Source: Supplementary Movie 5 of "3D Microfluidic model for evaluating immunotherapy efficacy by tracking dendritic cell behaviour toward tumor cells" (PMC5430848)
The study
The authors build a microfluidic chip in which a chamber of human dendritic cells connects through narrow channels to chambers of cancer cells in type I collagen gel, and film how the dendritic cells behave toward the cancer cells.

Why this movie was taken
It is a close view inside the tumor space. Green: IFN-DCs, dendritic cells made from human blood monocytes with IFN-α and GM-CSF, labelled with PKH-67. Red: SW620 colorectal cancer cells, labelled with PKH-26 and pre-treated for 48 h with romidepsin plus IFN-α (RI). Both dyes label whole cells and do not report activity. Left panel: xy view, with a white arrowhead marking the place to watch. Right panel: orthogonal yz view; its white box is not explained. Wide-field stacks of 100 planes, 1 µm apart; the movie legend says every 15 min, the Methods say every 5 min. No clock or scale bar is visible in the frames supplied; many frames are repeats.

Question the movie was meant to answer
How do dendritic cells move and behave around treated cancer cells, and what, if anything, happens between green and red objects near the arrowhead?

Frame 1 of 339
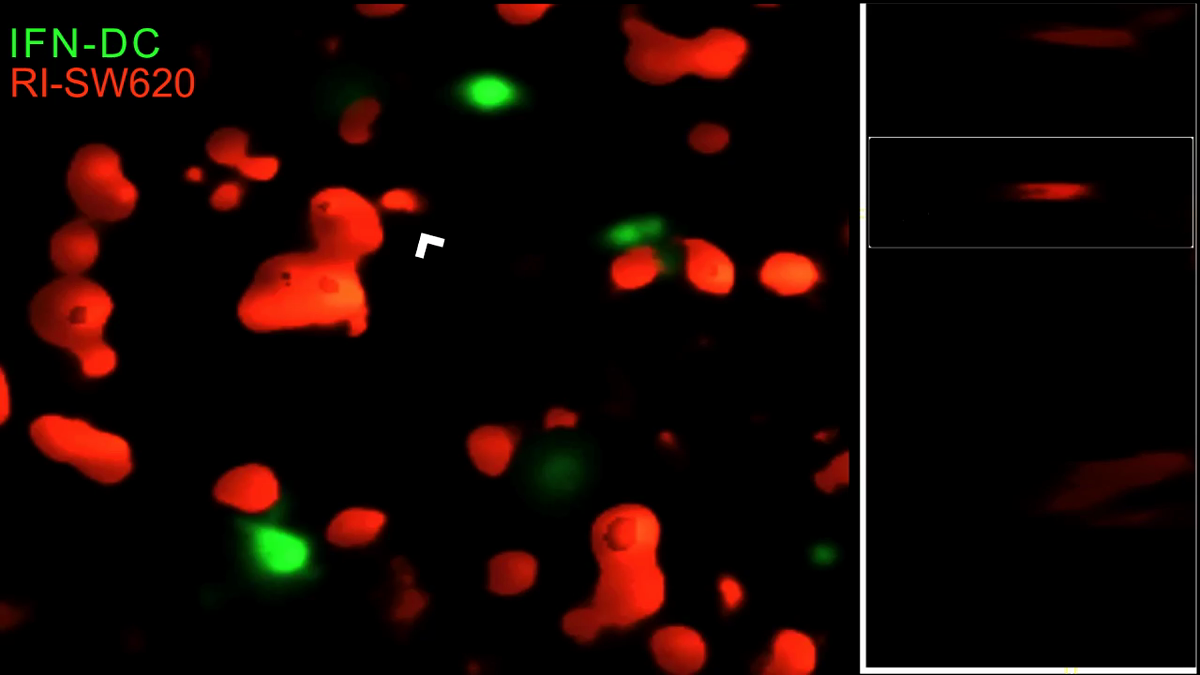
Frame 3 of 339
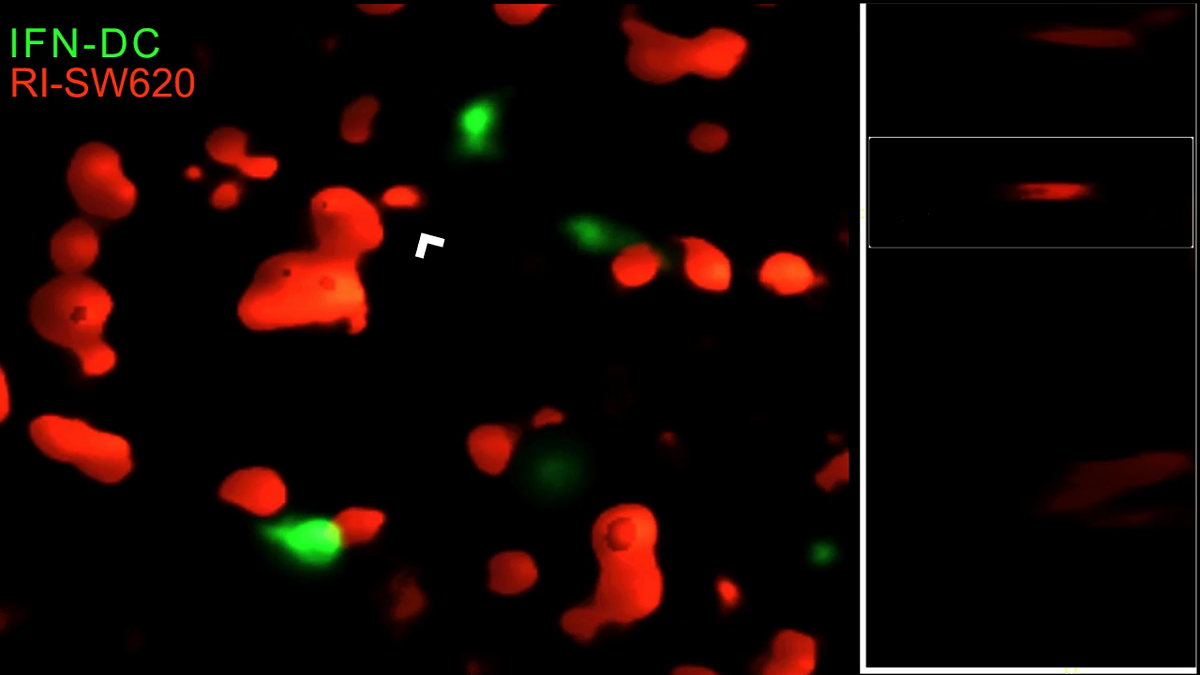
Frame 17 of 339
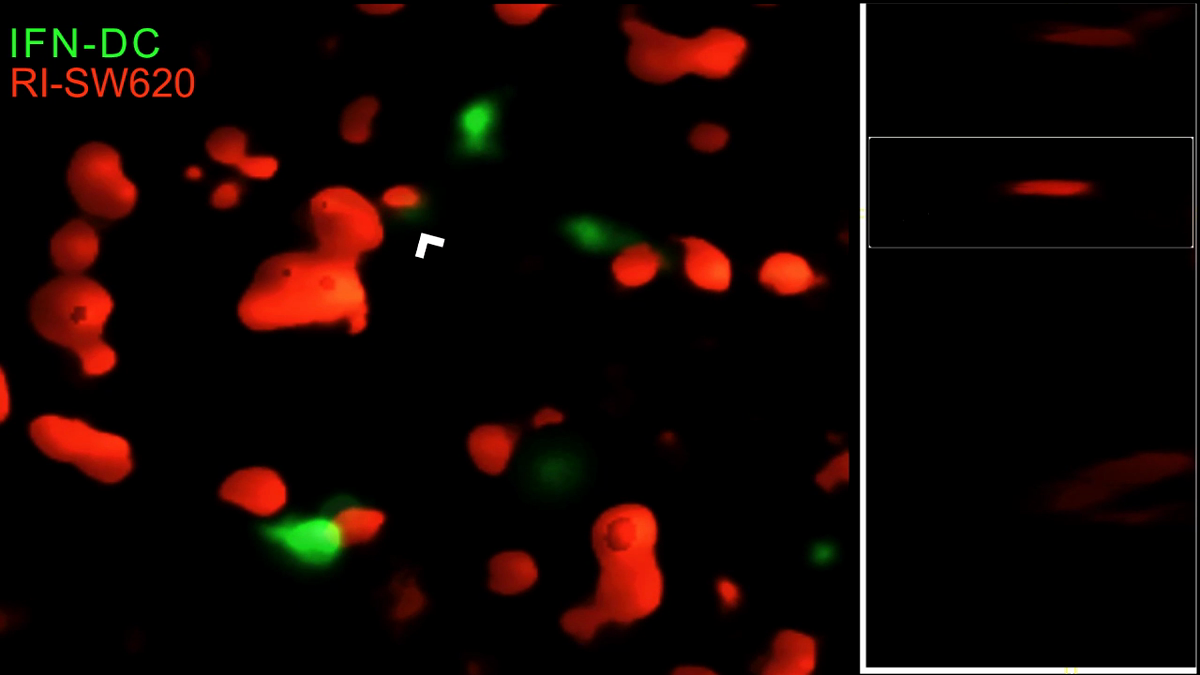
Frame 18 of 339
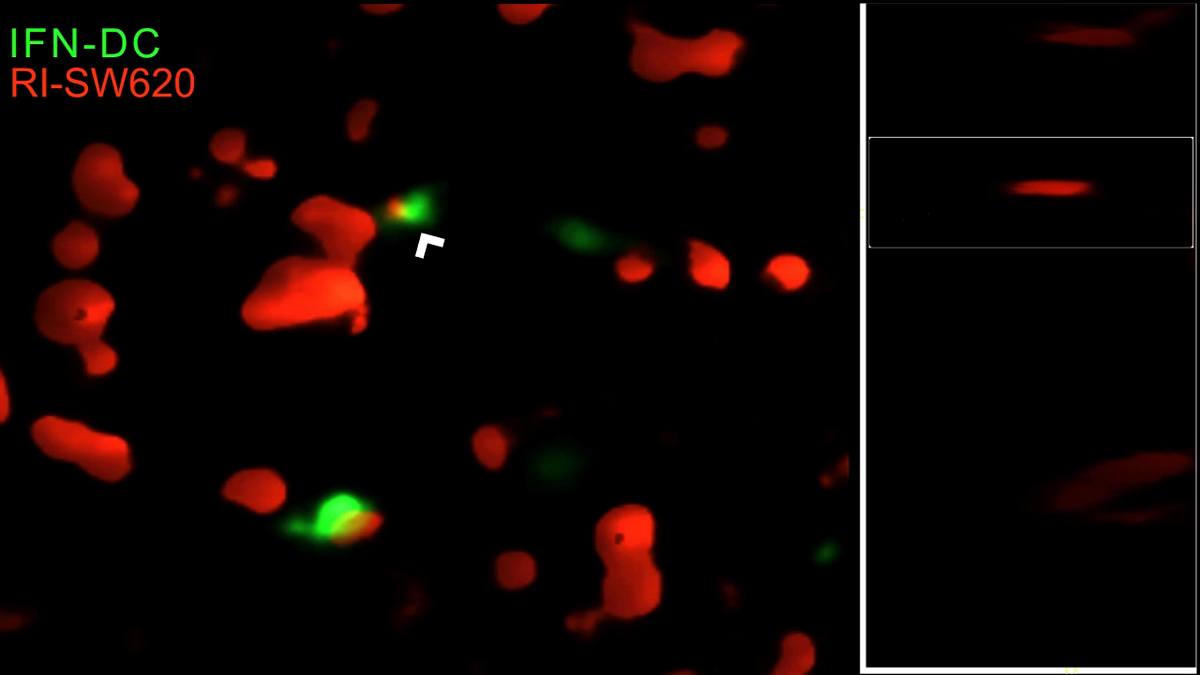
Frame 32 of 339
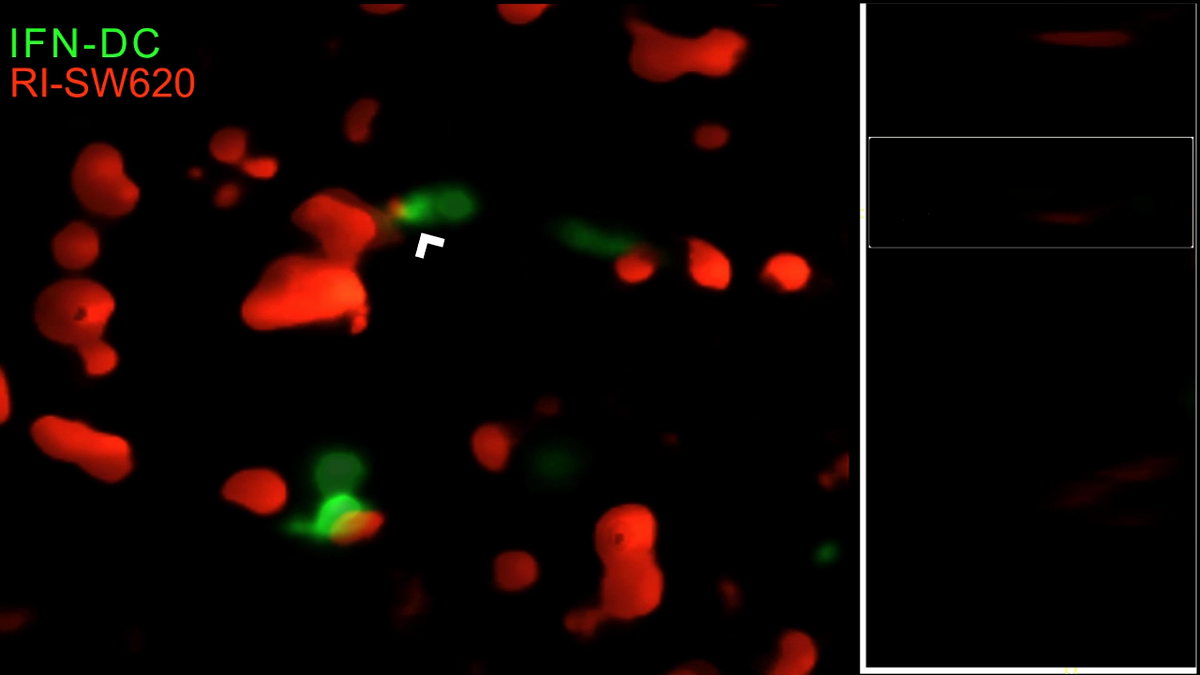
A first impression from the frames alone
One cluster lobe reshapes only where the IFN-DC visits: round lobe, then angular, pointed tip, then knob. Seen: the lobe is rounded at frames 1-17, smaller and angular during contact (18), drawn into a point at 33 and ends in a rounded knob at 48, while the lower lobe of the same cluster hardly changes. The tip and knob lie a little to the side of where the small separate body was, so they need not be that body. Inference: either the IFN-DC pushed the body down onto the cluster, or the treated SW620 cell made its own bleb or protrusion near the IFN-DC. The second would make the tumor cell an active partner, which the background does not mention. Part of the frame 18 change may come from the field-wide PKH-26 dip, but the later tip and knob cannot, because the rest of the cluster returns to its earlier outline.

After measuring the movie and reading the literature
Fragment may join tumor cluster, not be eaten
In one filmed encounter, a dendritic cell overlaps a small red fragment beside a drug-treated tumor cluster, the fragment disappears, the nearest lobe of the cluster gains a tip of roughly the fragment's size, and no red is detectable in the departing dendritic cell in the plane shown, so uptake of the fragment is not demonstrated there.

Three tests that the strongest reading needs cannot be run: following the fragment through the original stack, measuring red inside the dendritic cell at every depth, and comparing matched lobes that no dendritic cell visits. What follows is one event in five recorded moments, looped in the file.

A dendritic cell overlaps a small red fragment beside a two-lobed cluster of drug-treated colorectal cancer cells, then leaves. The nearer lobe does change shape, as the first reader saw. At contact it shifts about 18 pixels away; afterwards it swings back and carries a tip reaching 18-20 pixels beyond its old edge. The lobe's apparent shrinkage at contact is ordinary, because everything red dims then. The later growth is not: at threshold 80 the lobe is larger than before contact (x1.09, then x1.01), while 23 of 23 other objects, the fragment set aside, are smaller. At a lower threshold one object at the image edge nearly equals it in the last state. Drift does not explain the tip.

The words 'only where the dendritic cell visits' are too strong. The green cell overlaps the fragment, but no strong green comes near the lobe itself in any of the five moments. One small unvisited object also moves, and neither of the two other red cells clearly overlapped by dendritic cells forms a tip.

The paper's legend calls the event phagocytosis. At contact the dendritic cell area holds 291 clearly red pixels; in both later moments it holds none. The lobe's excess area, corrected for dimming, is about 590 and 477 pixels, against 556-597 and 425-539 expected for the fragment. My leading account, at about 40%, is that the fragment was pressed onto or drew back into the lobe. Against it, the match fails to hold tightly at higher thresholds, the tip lies at a different depth from the fragment, and the display is saturated. Uptake with hidden cargo and a bleb made by the tumor cell itself each keep about 25%. Cause and mechanism are untested, and the dyes report no activity.

All seven figures were viewed. Fig 7 supports uptake in other cells and is not challenged here. None shows this event. Blebbing and fragments of apoptotic cells are known. What is left as new is narrow: in this one published example, the red is not seen leaving with the dendritic cell, and the neighbouring lobe grows as the fragment vanishes.

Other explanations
1) Authors' reading, about 25%: the body was phagocytosed and the tip is separate. For: yellow overlap in xy and yz at contact, loss of the body, and uptake shown in other cells in Fig 7. Against: 0 red px >60 in the DC in 2 of 2 later states. The xy view looks like a section, since objects in yz lack xy matches (inference), so cargo out of plane stays possible.
2) Tumor cell's own bleb or protrusion, body lost separately, about 25%. For: RI gives about 41% annexin V-positive cells (Fig 1b); apoptotic cells bleb; no green on the lobe; depth offset and loose match at high threshold. Against: 0 of 23 other objects gained area at threshold 80, so such growth is not common in this field over this time. A tethered fragment retracting is a middle case that cannot be separated from the best account.
3) Focus, depth or brightness artefact, about 10%. For: field-wide dip, depth offset, only five states. Against: lower lobe fits at 0.94-0.97, no gross drift, lobe grows while 23 of 23 others shrink. It does explain the lobe's area loss at frame 18.

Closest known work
Nearest: PMC5430848 (source, opened). Same event, called phagocytosis. Left as new: the lobe's shift and tip, its area gain (1 of 24 objects), and no detectable in-plane red in the departing DC.
PMC4490561 (opened, searched passages): apoptotic monocytic cells bleb, extend beaded protrusions and shed apoptotic bodies. Same kind of protrusion and fragment; differs in cells and direction (release, not joining), and no phagocyte contact in the passages read.
PMC4612333 (opened, searched passages): IFN-alpha monocyte-derived DCs take up apoptotic blebs less than IL-4 DCs; makes failed uptake plausible, no shape dynamics in the passages read.
PMC4553390 (opened, searched passages): microglia carry off annexin V-marked material visible inside them; no such cargo seen here.
PMC9947010 (opened; only reference-list hits): CD47 and calreticulin on apoptotic blebs; no shape result seen.
PMC8850298 (not opened, abstract only): trogocytosis review.

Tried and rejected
Frame-18 change as only the dip: rejected for the shift (far-side edge moves outward) but accepted for the area loss. Stage drift: rejected, 0.6 px or less. File repeats as replication: rejected. Same-frame comparison of yz and xy: rejected, out of step. DC pushing directly on the lobe: not seen, 0 px of green >80 near it. 'Tumor cell as active partner': not testable with these dyes. Tip equals body at every threshold: rejected. A general rule about DC contact: rejected, 0 of 2 other overlapped cells form a tip.

